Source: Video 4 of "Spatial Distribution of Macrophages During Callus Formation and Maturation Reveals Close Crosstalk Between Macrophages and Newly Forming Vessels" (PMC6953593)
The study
The authors cut a gap in the femur of mice (osteotomy) and follow macrophages and blood vessels during healing, using stained bone sections and repeated imaging of living mice.

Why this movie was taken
It belongs to a set of four movies taken on days 2, 3, 4 and 5 after surgery; this one is listed as day 5. A thin gradient-index (GRIN) lens fixed in the gap lets a two-photon microscope view the tissue in an anaesthetised, heterozygous female CX3CR1:GFP reporter mouse. Green: GFP in CX3CR1+ cells (myeloid cells, including macrophages). Red: Qtracker 655, injected into the blood to show perfused vessels. Single panel; each frame is an angled maximum intensity projection of a stack of about 18 planes, taking about 60 s. The printed clock runs from 0:00:00 to 1:00:03, read as about 1 h. Scale bar 100 µm.

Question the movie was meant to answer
How are CX3CR1+ cells and perfused vessels arranged in the gap at this stage, and do the cells move?

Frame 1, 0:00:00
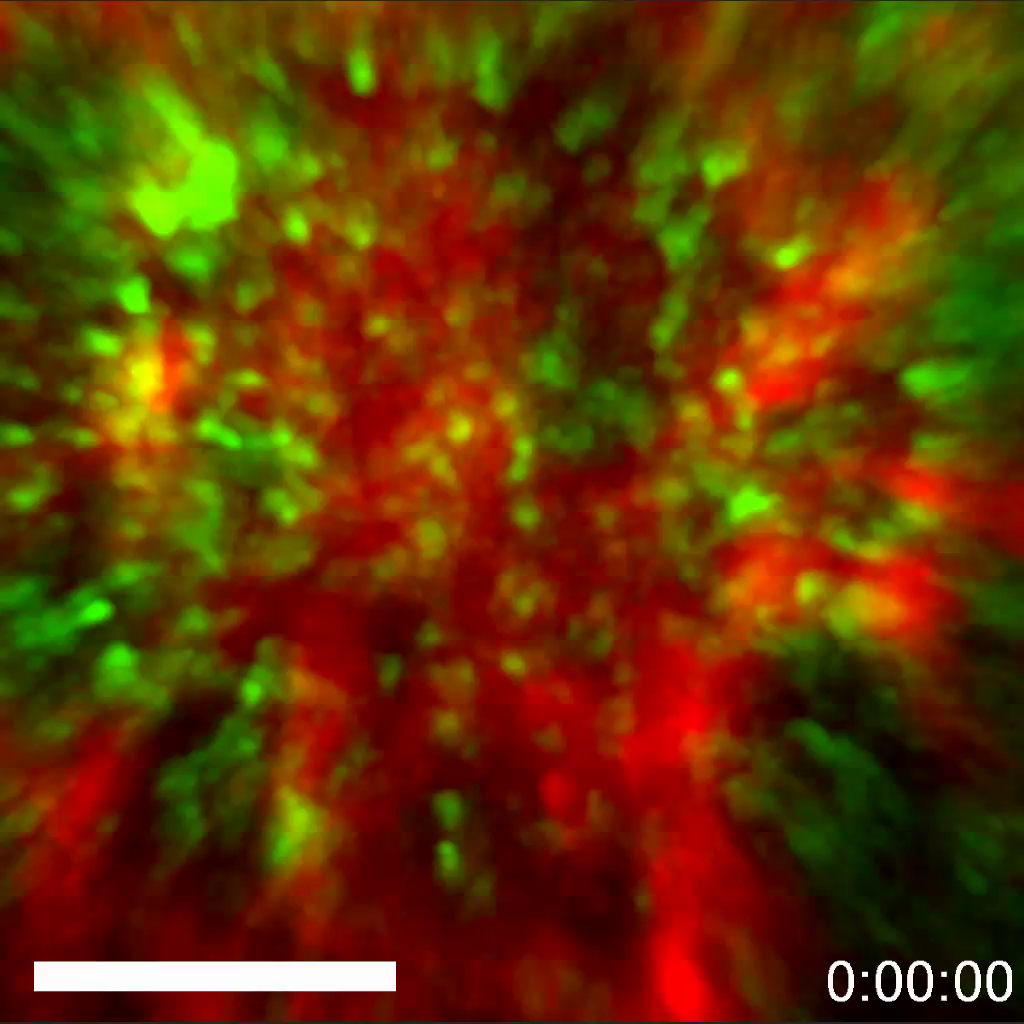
A bone gap five days after the cut is normally being rebuilt from blood clot into granulation tissue: monocytes enter from blood and marrow and become macrophages that clear debris and release growth signals, while endothelial cells sprout new vessels that bring in oxygen and more cells. GFP reports CX3CR1 expression, so it marks monocytes and macrophages broadly, along with dendritic and NK cells [PMC5735140], and cannot tell their subtypes apart; Qtracker marks only vessels that receive blood flow. The hour of imaging asks how these two populations are arranged and whether the myeloid cells travel or stay put.

The gap is already densely populated and perfused. Many CX3CR1+ cells, mostly compact bodies about 10 µm across, lie scattered and in loose strings between the vessels, and one intense patch about 30 µm wide is probably several cells packed together. Qtracker fills broad channels, some 20 to 25 µm wide, so blood reaches this tissue; the hazier signal in the centre could be fine vessels blurred together or tracer leaking from immature ones, and such dots are known to escape leaky marrow vessels [PMC5735140]. Some cells overlap the vessels, which fits a perivascular position, but depth projection or uptake of tracer would look similar. The radial stretching toward the edges is lens distortion, so it says nothing about cell shape. Movement cannot be judged yet.

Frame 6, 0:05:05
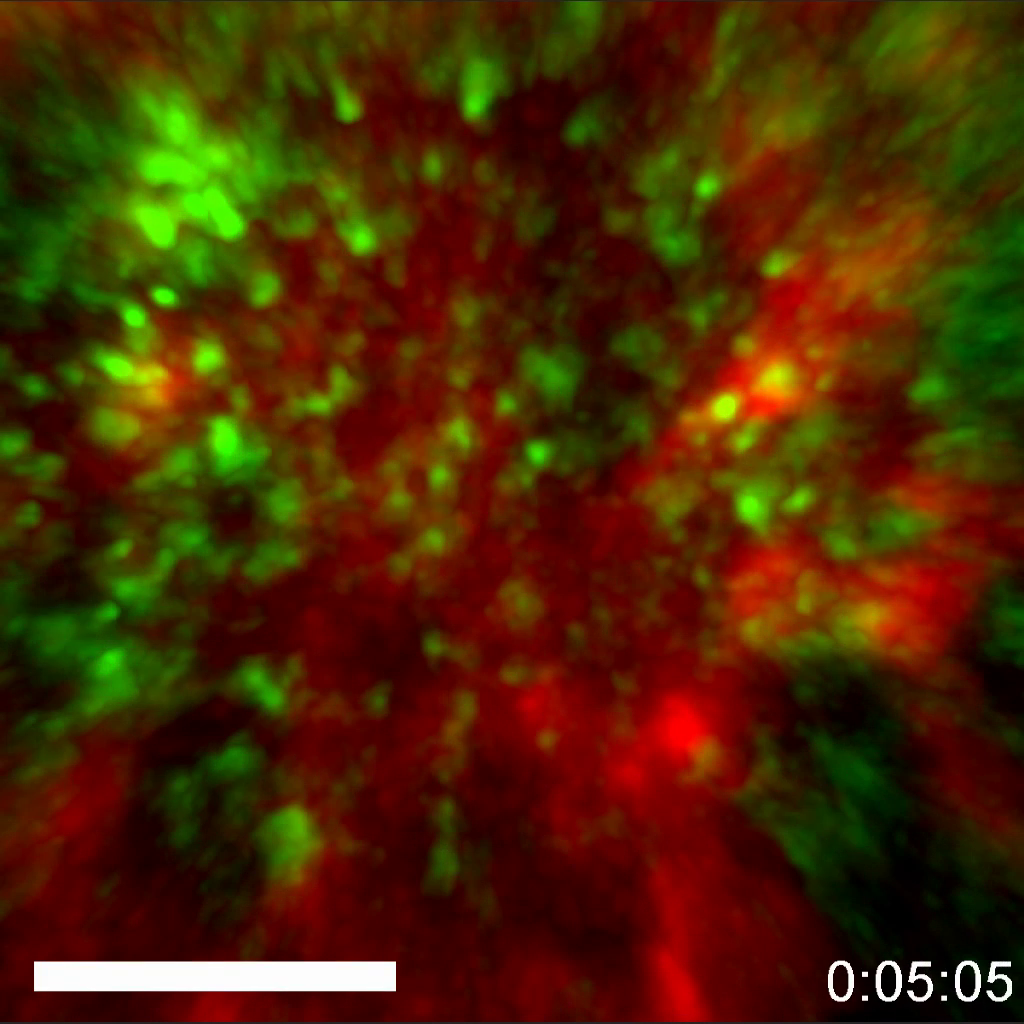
The myeloid cells are already rearranging on a scale of minutes, while the main perfused vessels keep their course. The intense CX3CR1+ patch opens into several separate bodies, supporting the earlier guess that it was a cluster; its cells either shifted apart or came into clearer focus. Just below it, beside the left-hand vessel, small CX3CR1+ cells change position and outline from minute to minute, and a thin string gives way to a compact bright body. That patchwork of local change fits actin-driven crawling and probing, though a one-minute gap is too long to follow every cell with confidence.

One cell can be followed: a rounded CX3CR1+ cell advances about 8 µm along the right-hand vessel. The whole field shares only 2 to 3 µm of that shift, and the bright cell just below it barely moves, so it is probably creeping at about 1 µm per minute, perhaps using the vessel as a track. A second bright cell joins it late, having crawled in or risen from another depth. The hazy central Qtracker signal weakens, but a small focal shift or tracer clearance could cause this, so it does not show vessel loss.

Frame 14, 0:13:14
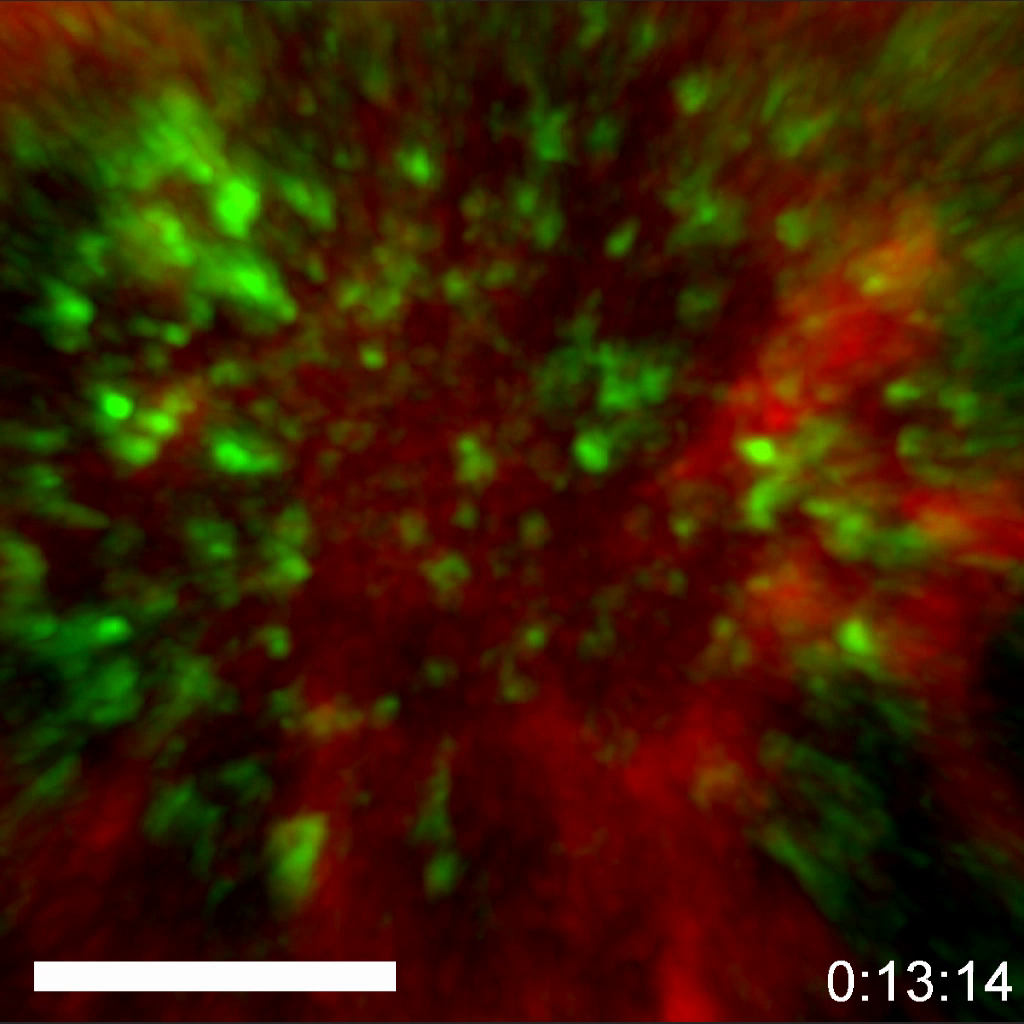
A few myeloid cells now travel short distances while others only reshape. Beside the left-hand vessel, the brighter of two small CX3CR1+ cells moves about 14 µm inward in three minutes, past a bright neighbour that stays put, and is lost from view by about 9 min. That is roughly 4 µm per minute after allowing for tissue shift, which fits a crawling cell, though only four frames show it. The cell on the right-hand vessel also creeps on and comes up against the CX3CR1+ group below it by about 11 min. By contrast, the bright cell below the left-hand vessel stays rounded until about 9 min, then elongates sideways while its centre moves only a few micrometres. That is probably actin-driven spreading, although a neighbour touching it could add to the outline.

The tissue itself also moves. Cells and the right-hand vessel slide together by about 7 to 9 µm between 5 and 13 min, and the central cells change most from minute to minute then, so part of the turnover I read as crawling is probably tissue shifting through the imaged volume. Qtracker fades at the left-hand vessel, at a lower bright spot and in the haze, while the broad right-hand vessel stays filled, so the fading does not demonstrate vessel loss.

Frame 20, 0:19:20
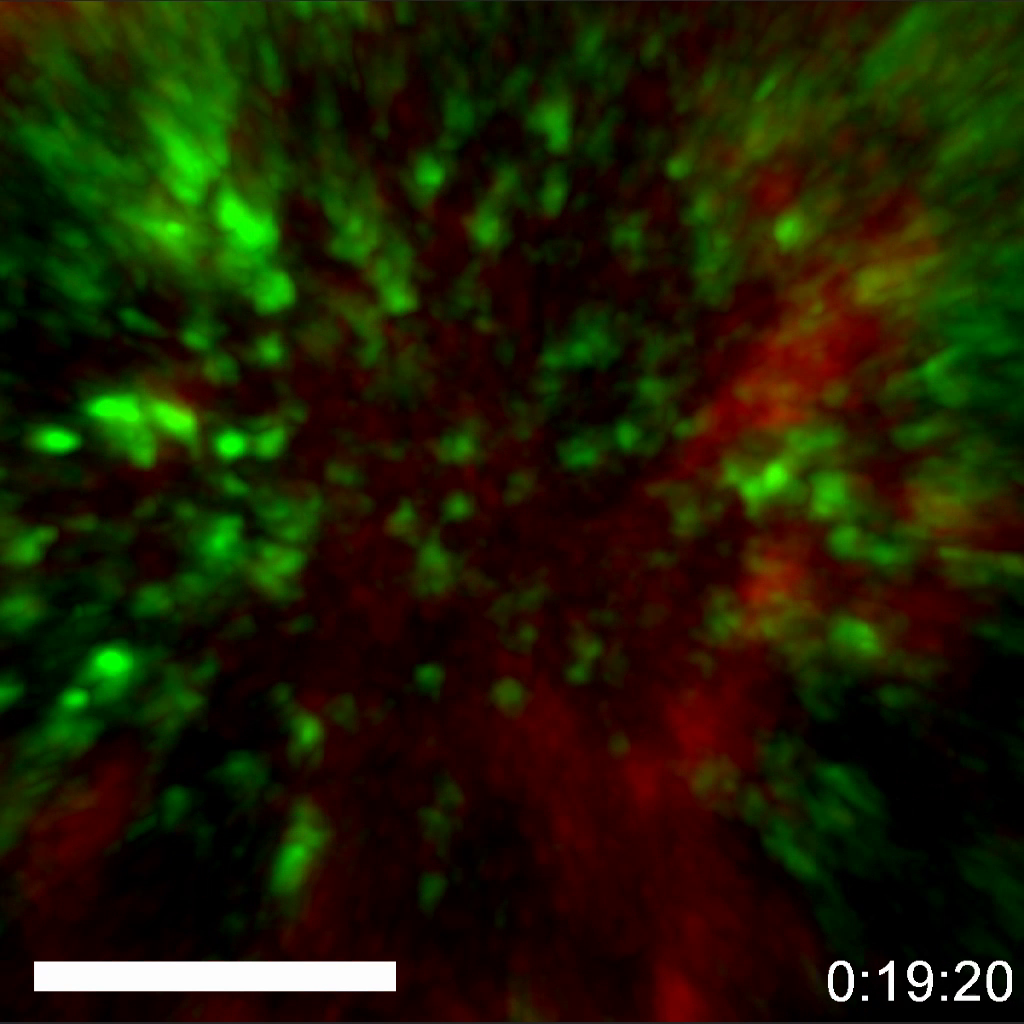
One myeloid cell now makes a directed journey while most neighbours reshape near fixed positions. In the upper centre of the gap, a small CX3CR1+ cell moves about 16 µm outward in six minutes, first dim and elongated, then compact and bright. The surrounding tissue shifts only about 1 µm in that time, so the cell is probably crawling, at nearly 3 µm per minute; GFP cannot say whether it is a newly arrived monocyte or another CX3CR1+ cell. The bright cell below the left-hand vessel shows the opposite behaviour: it is compact again by 14:15 and its centre then moves no more than about 3 µm. The sideways spreading I described was therefore brief, or came from an adjacent cell. Beside the vessel, separate rounded bodies crowd together and then resolve into two elongated ones, while another cell brightens on their outer side. Contact between macrophages could produce this, but so could cells overlapping in depth.

Qtracker weakens over most of the field, including the haze and the outer right-hand channels, while GFP stays strong. A general loss of light is therefore unlikely; tracer leaving the blood or the tissue, or vessels shifting out of the imaged depth, could explain it. The main right-hand vessel remains labelled, though dimmer, so the fading does not show that flow has stopped or vessels have regressed.

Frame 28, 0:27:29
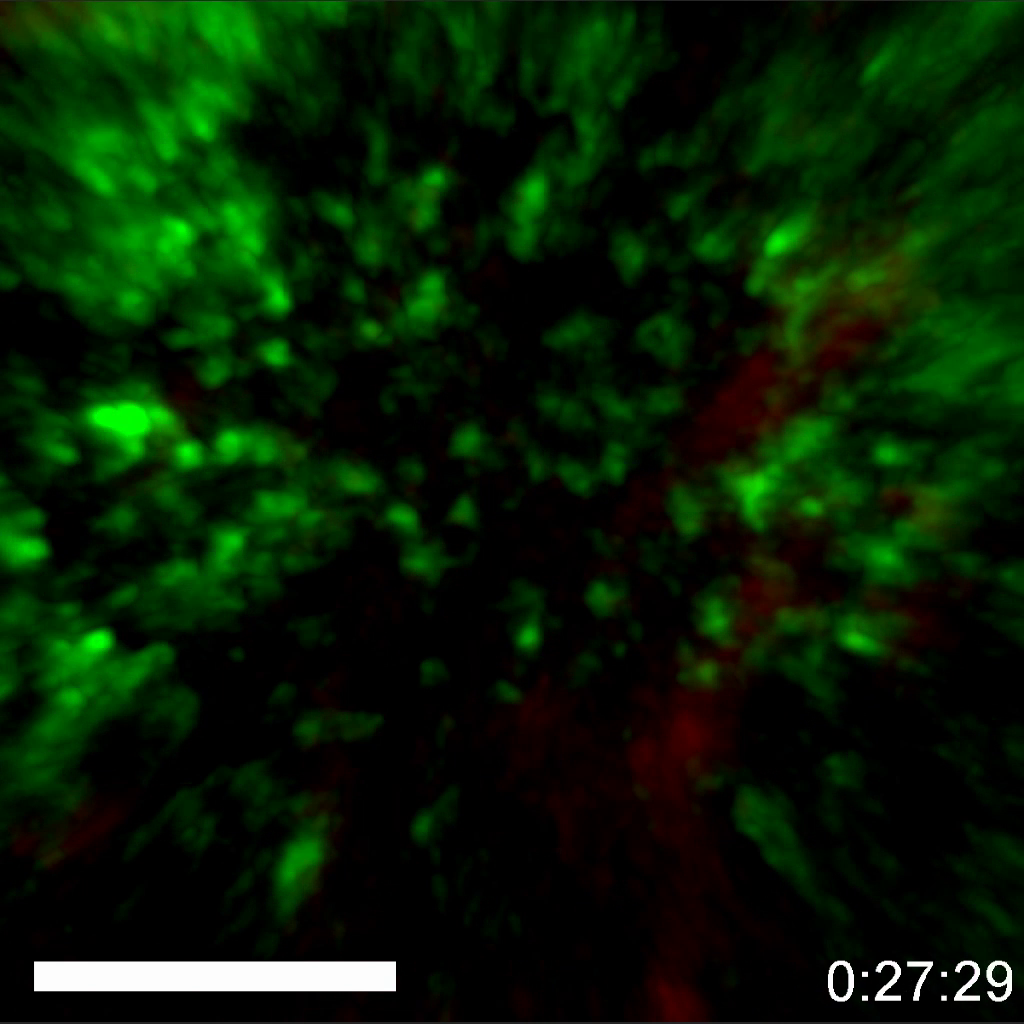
The travelling cell in the upper centre continues outward for about 9 µm until about 22 min, then runs into an elongated CX3CR1+ body farther out and can no longer be told apart. Most of the population holds its places while individual cells reshape, as macrophages working locally would. The CX3CR1+ cells against the right-hand vessel and near the lower margin stay within about 6 µm of where they were. Beside the left-hand vessel, the two elongated bodies brighten and dim in turn and end as one bright body; the pair below them merges and splits, and a small cell appears between the two groups by 26:28. Contact or crawling could explain this, but so could overlap in depth.

Qtracker falls steadily in the haze and vessels alike, and the right-hand vessel keeps its course, so falling tracer in the blood now seems likelier than vessels leaving the imaged depth, though reduced detection remains possible. Progressive leakage should have thickened the haze; it does not. Many overlapping cells also lose their Qtracker signal, which makes lasting uptake less likely there.

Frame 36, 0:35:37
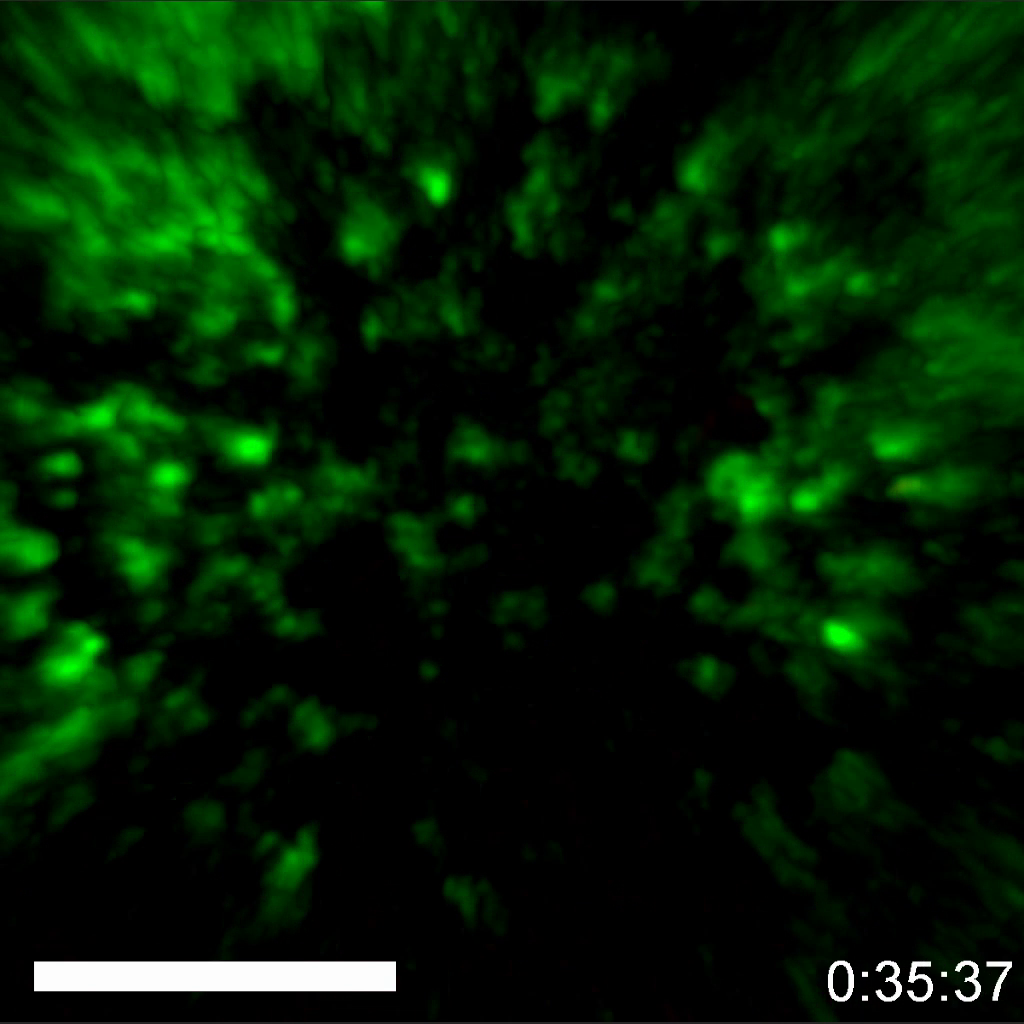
The perfused vessels drop out of view while the myeloid cells remain, so from here the movie can report only on the cells. Qtracker fades sharply by 30:32 and is almost gone by 34:36. Arrested flow alone would probably trap tracer in the vessel rather than erase it. Many small central CX3CR1+ cells also dim, but the cell pattern changes no faster than before and the field hardly shifts sideways, so tissue sliding out of the imaged depth is an unlikely main cause. Clearance from the blood fits better, since related marrow imaging gave fresh quantum dots before each recording [PMC5735140]; weaker tracer detection could contribute.

Beside the left-hand vessel's former position, the single bright body resolves into about five by 30:32, showing again that several cells were packed together. Most then dim into a loose strand, through dispersal or depth change, but two compact cells on the inner side hold within a few micrometres for five minutes. The bright cell toward the lower right moves only about 5 µm. This fits local probing; I see no further directed run here.

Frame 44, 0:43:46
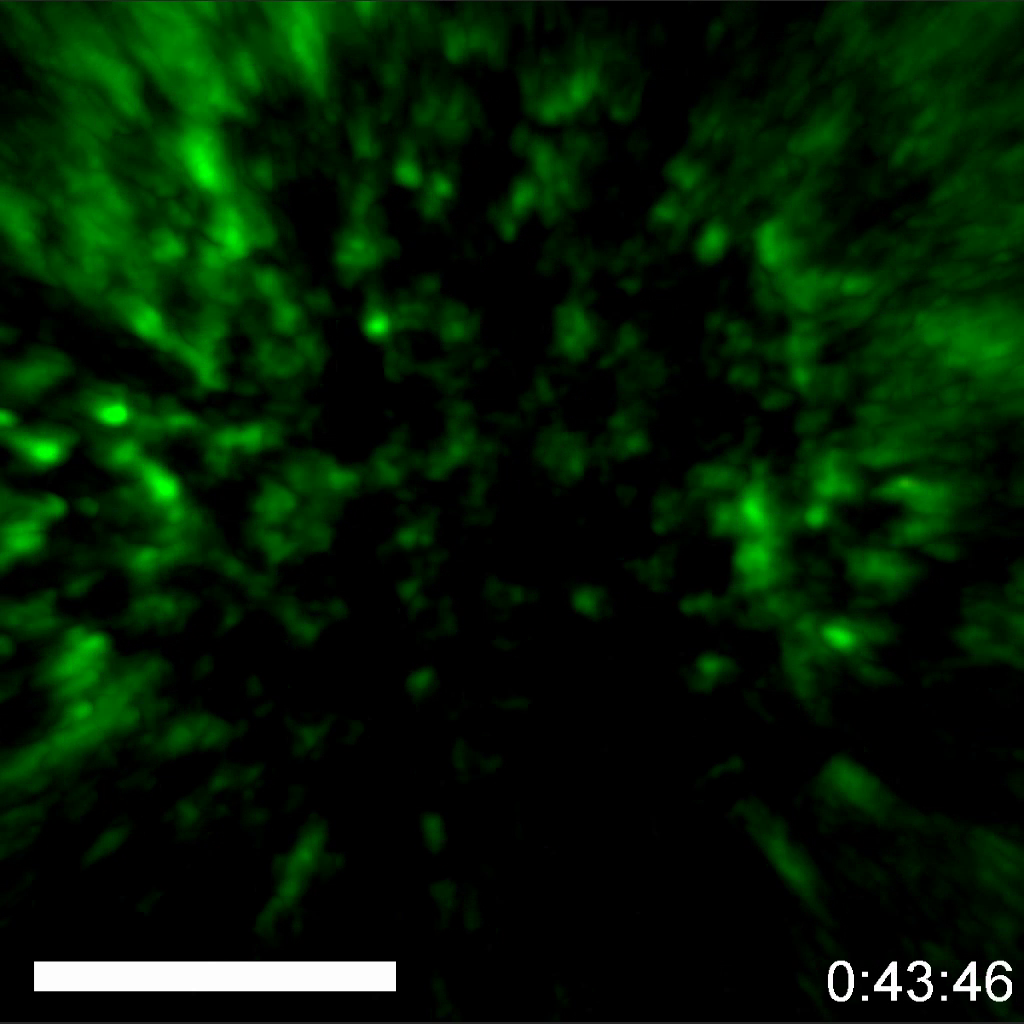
The myeloid cells go on reshaping at near-fixed positions, with no visible Qtracker recovery. The bright cell toward the lower right stays within about 2 µm, as does a small cell in the upper left of the gap that brightens late. Such stable landmarks again argue against a large shift of the whole tissue; tracer loss or weaker detection fits the missing vessels better.

Of the two compact cells I called steady, the brighter holds until about 38:41, then elongates and dims. Its neighbours briefly form a ring about 25 µm across, then separate into distinct bodies by 42:45. On the right, a compact group becomes a strand with two bright parts; one cell may have stretched or a second moved in beneath it. The dense upper-left population also resolves into discrete cells, then shows a bright inner edge. Macrophages probing and adjusting contacts could produce these changes, but small depth shifts could add to them. No directed run is evident in these eight minutes.

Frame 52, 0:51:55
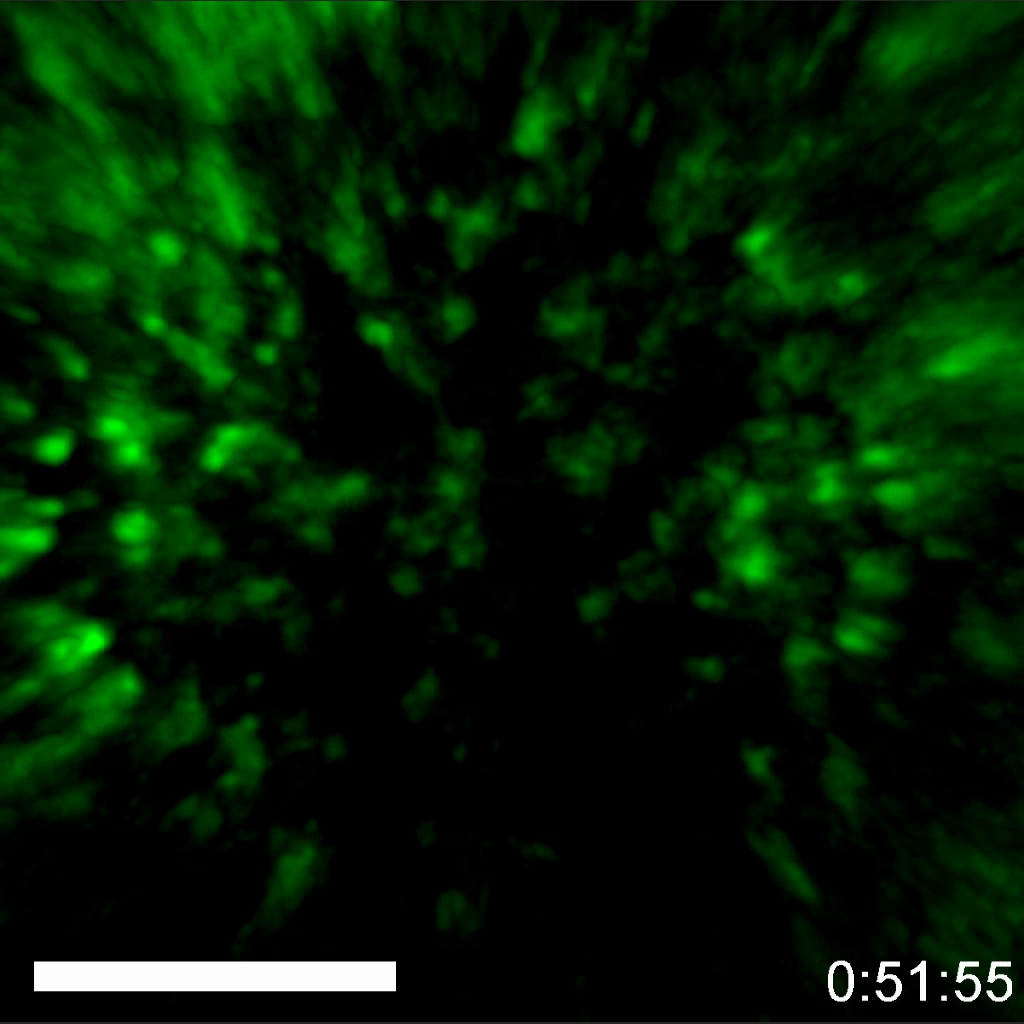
The myeloid cells still hold their positions while changing shape and brightness, with no directed travel in this interval. The small cell in the upper left of the gap stays within a few micrometres, brightening around 44:47 and then gaining a faint tail toward the centre. The tail may be an extending process or a neighbouring cell. Farther to its left, a rounded cell brightens by 47:50 and stays put, while a dim strand below becomes a bright arc by 50:53. Appearance in place points to rounding up, contact or a small depth change rather than arrival from afar, since GFP expression would not normally rise that fast.

On the right, the strand's two bright parts persist for the full eight minutes, so I now favour two touching cells over one stretched cell. Beside them a cell-free space about 20 µm wide is present from the start; thin CX3CR1+ cells or processes outline it most clearly around 48:51, then it partly fills by about 51 min, through local rearrangement or a shift in depth. The bright cell below shifts only about 5 µm. Qtracker does not return, so perivascular position cannot be tested here.

